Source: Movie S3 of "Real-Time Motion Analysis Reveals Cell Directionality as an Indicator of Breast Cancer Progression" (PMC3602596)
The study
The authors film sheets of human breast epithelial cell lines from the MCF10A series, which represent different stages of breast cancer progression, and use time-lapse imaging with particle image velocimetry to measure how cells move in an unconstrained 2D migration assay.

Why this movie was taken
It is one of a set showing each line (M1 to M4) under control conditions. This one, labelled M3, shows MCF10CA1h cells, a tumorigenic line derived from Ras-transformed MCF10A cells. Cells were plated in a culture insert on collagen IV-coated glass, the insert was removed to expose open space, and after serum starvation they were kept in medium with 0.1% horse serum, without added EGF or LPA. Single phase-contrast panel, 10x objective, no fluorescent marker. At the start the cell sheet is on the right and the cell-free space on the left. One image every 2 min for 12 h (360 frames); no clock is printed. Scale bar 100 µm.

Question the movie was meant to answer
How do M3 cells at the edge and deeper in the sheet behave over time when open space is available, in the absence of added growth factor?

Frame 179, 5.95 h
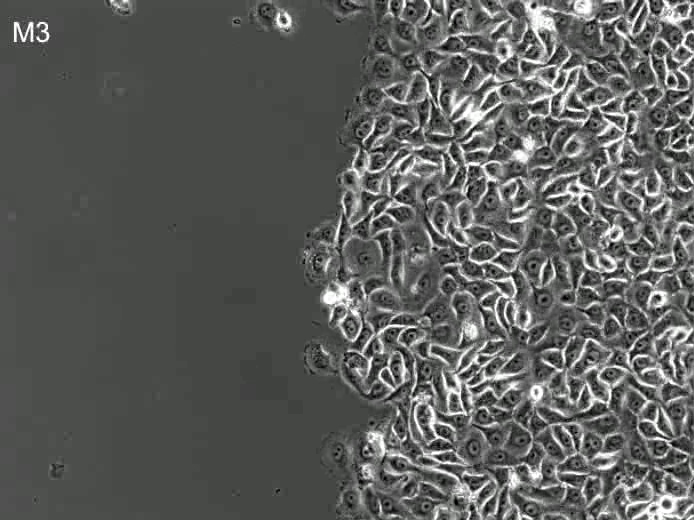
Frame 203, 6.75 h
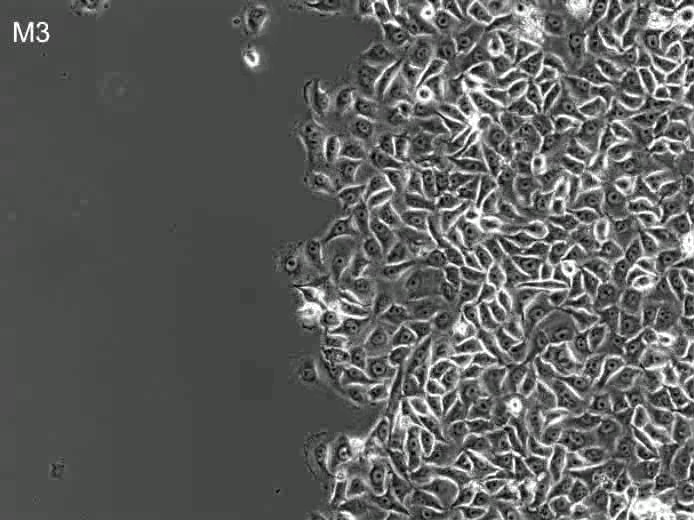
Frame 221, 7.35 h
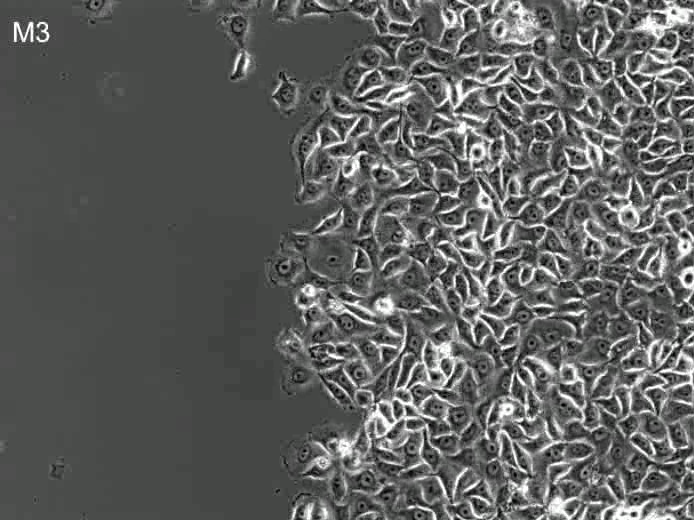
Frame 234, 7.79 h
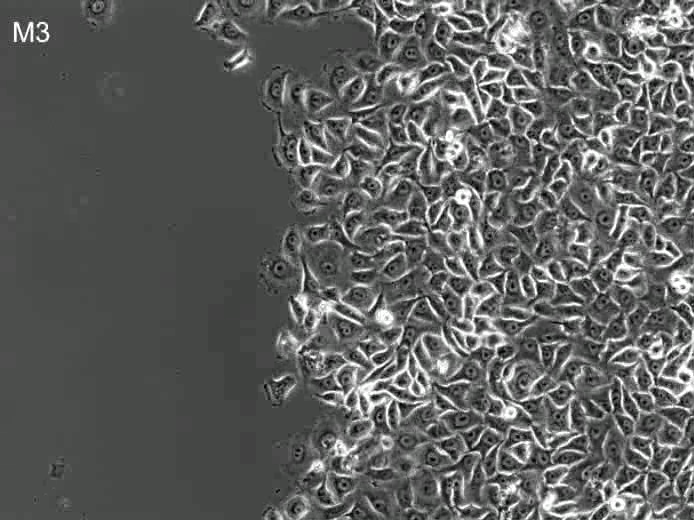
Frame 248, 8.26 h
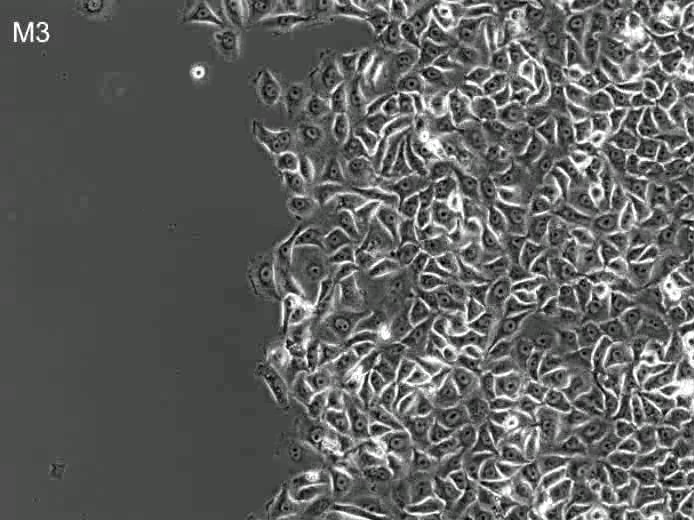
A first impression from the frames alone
An isolated cell travels fast when rounded and stalls when elongated. The frames show shape and speed alternating together. While compact or round (about 5.95-6.75, 8.2-9.0, 10.26-10.96 and 11.0-11.6 h) the cell covers roughly 75-95 µm per episode, about 100-130 µm/h by rough reading against the scale bar. While elongated (about 6.85-7.86 and 9.2-9.93 h) it gains only about 25 µm or less. The rounded speed is two to three times that of the front, the reverse of the usual expectation that elongated, attached cells migrate and round ones sit still. Travel goes outward, back to the sheet, then outward again, which argues against steady medium drift. The notes treated the shape cycling as inefficient and did not link shape to speed. Inference: the cell may switch between an adhesive, stalled state and a weakly adhesive, contractile (amoeboid-like) state. Passive rolling between attachments is the main alternative.

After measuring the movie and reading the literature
Lone cell moves when compact, stalls when stretched
One cell of a breast tumour line, outside its sheet, crawled about three times faster while compact than while stretched and free of neighbours, and swapped between these shapes several times over six hours; three other lone cells in the movie did not show this.

What fails first. The shape-speed pattern was found in one of four lone cells; the other three show no such relation, although none becomes as round and refractile. It also weakens when frames touching neighbours are included (rho about -0.3, circular-shift p=0.055), because the cell is then long and still fast. Adhesion, force and myosin cannot be tested from this movie.

What is seen. The lone cell ahead of the upper margin is one object through all frames 179-360. Free of neighbours, it moves at a median of 150 µm/h when compact and 50 µm/h when stretched. Five compact episodes beat five stretched ones in 24 of 25 pairings, p=0.016, a statement about this cell only. Away from state changes the values are 148 and 49, resting on two compact runs and one stretched phase. One short compact episode is inflated by recoil.

It is unlikely to be drifting: during its longest run two floating specks travel at over 400 µm/h rightward while it heads left, though later speck tracks near the sheet are mixed. Rolling is also unlikely: where a small dark ruffle is resolved, in 27 compact frames, it points to the coming motion more than shifted pairings do (0.72 against 0.30, p=0.014).

What is inferred. I favour one-fronted crawling interrupted by phases in which opposite ends hold the cell, at about 55%. Both ends carry dark tips in 18 of 51 stretched frames and 1 of 80 compact ones. That supports the contrast, yet most stretched frames score as one-ended and the longest stall is two-ended in only 6 of 25; the score also misses some two-ended frames judged by eye. Four of six stretched phases end with a 16-21 µm jump, and only one of those leads to a long free compact run. A weakly adhesive amoeboid state remains possible at about 25%, since most compact frames show no resolved front.

"Faster than the front" holds only for net advance of 44-48 µm/h; the paper's M3 local speeds, about 80 to 180 µm/h, bracket it.

Setting. The paper notes that M3 cells move independently but plots sheet averages; Fig S8 shows lone M3 cells of varied shape, fixed. Nearest opened work is PMC8880509, rounder and faster Ras-transformed fibroblasts as a population, and PMC9563996, mode-switching within Dictyostelium cells. What remains new is one clear example in one cell. The useful test is many isolated MCF10CA1h cells with F-actin and paxillin, scoring front number separately from roundness.

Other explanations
1. Weakly adhesive, contractile (amoeboid-like) compact state, about 25%. For: refractile, small footprint (about 750-1000 vs 1000-1600 µm²), fast, no front resolved in most compact frames. Against: where a ruffle is resolved it faces the motion. Adhesion and blebs cannot be judged at 10x. It may coexist with the favoured reading.
2. Neighbour contact sets the states, about 12%. For: 46 of the speed samples are in contact, and some stretching begins there (209-222). Against: 277-301 and 351-356 occur without visible contact.
3. Passive rolling or medium flow, about 5%. Against: opposite-going specks in the longest run, ruffle predicts direction; later speck tracks are mixed.
4. Mitotic rounding, under 2%: 1.1 h round, travelling, no division.
5. Centroid error or recoil, about 3% as the whole effect: two centroids agree and interior frames keep the difference, but it inflates short compact episodes.

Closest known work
Nearest opened: PMC8880509 (keyword passages). Ras-transformed metastasising human fibroblasts are less elongated, less spread and faster than controls. Same direction of shape and speed; differs as a comparison between lines, not switching within one cell.
PMC9563996 (passages): Dictyostelium lacking NF1, with raised Ras activity, switches reversibly between amoeboid and fan-shaped motility within a cell (48 events, 94 recordings). Same kind; different organism and modes.
Abstracts only: PMC4802415 (Rac1-RhoA-PAK bistability and motility switches in MDA-MB-231); PMC5206284 (bistable lamellipodial fragments); PMC7407199 (fibroblasts without lamellipodia can elongate); PMC11378911 (excitable Rho in retractions).
Competing protrusions and rear release are general background knowledge; my searches did not return a direct precedent to test against. Left as new: one example of the alternation in one MCF10CA1h cell.

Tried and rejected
Cell swap: rejected (4). Drift: unlikely in the longest run; later speck tracks mixed (35). Length-speed rule over all frames: weak, p=0.055 (12). Generality: flat detached cell (112-145) rho -0.24, p=0.19, with a likely tracking error as it rejoins the sheet (28); two bottom cells (312-347) rho +0.25 and +0.28, fixed windows (35); none of these three rounds up in the same way. Two-ended stall as the usual stretched state: only 18 of 51 frames (40). Harmonic polarity score: uninformative (19). Bright cell at the top edge, 130-156, leaves view, so identity is unproven (18). Not possible here: adhesion, force or inhibitor tests.

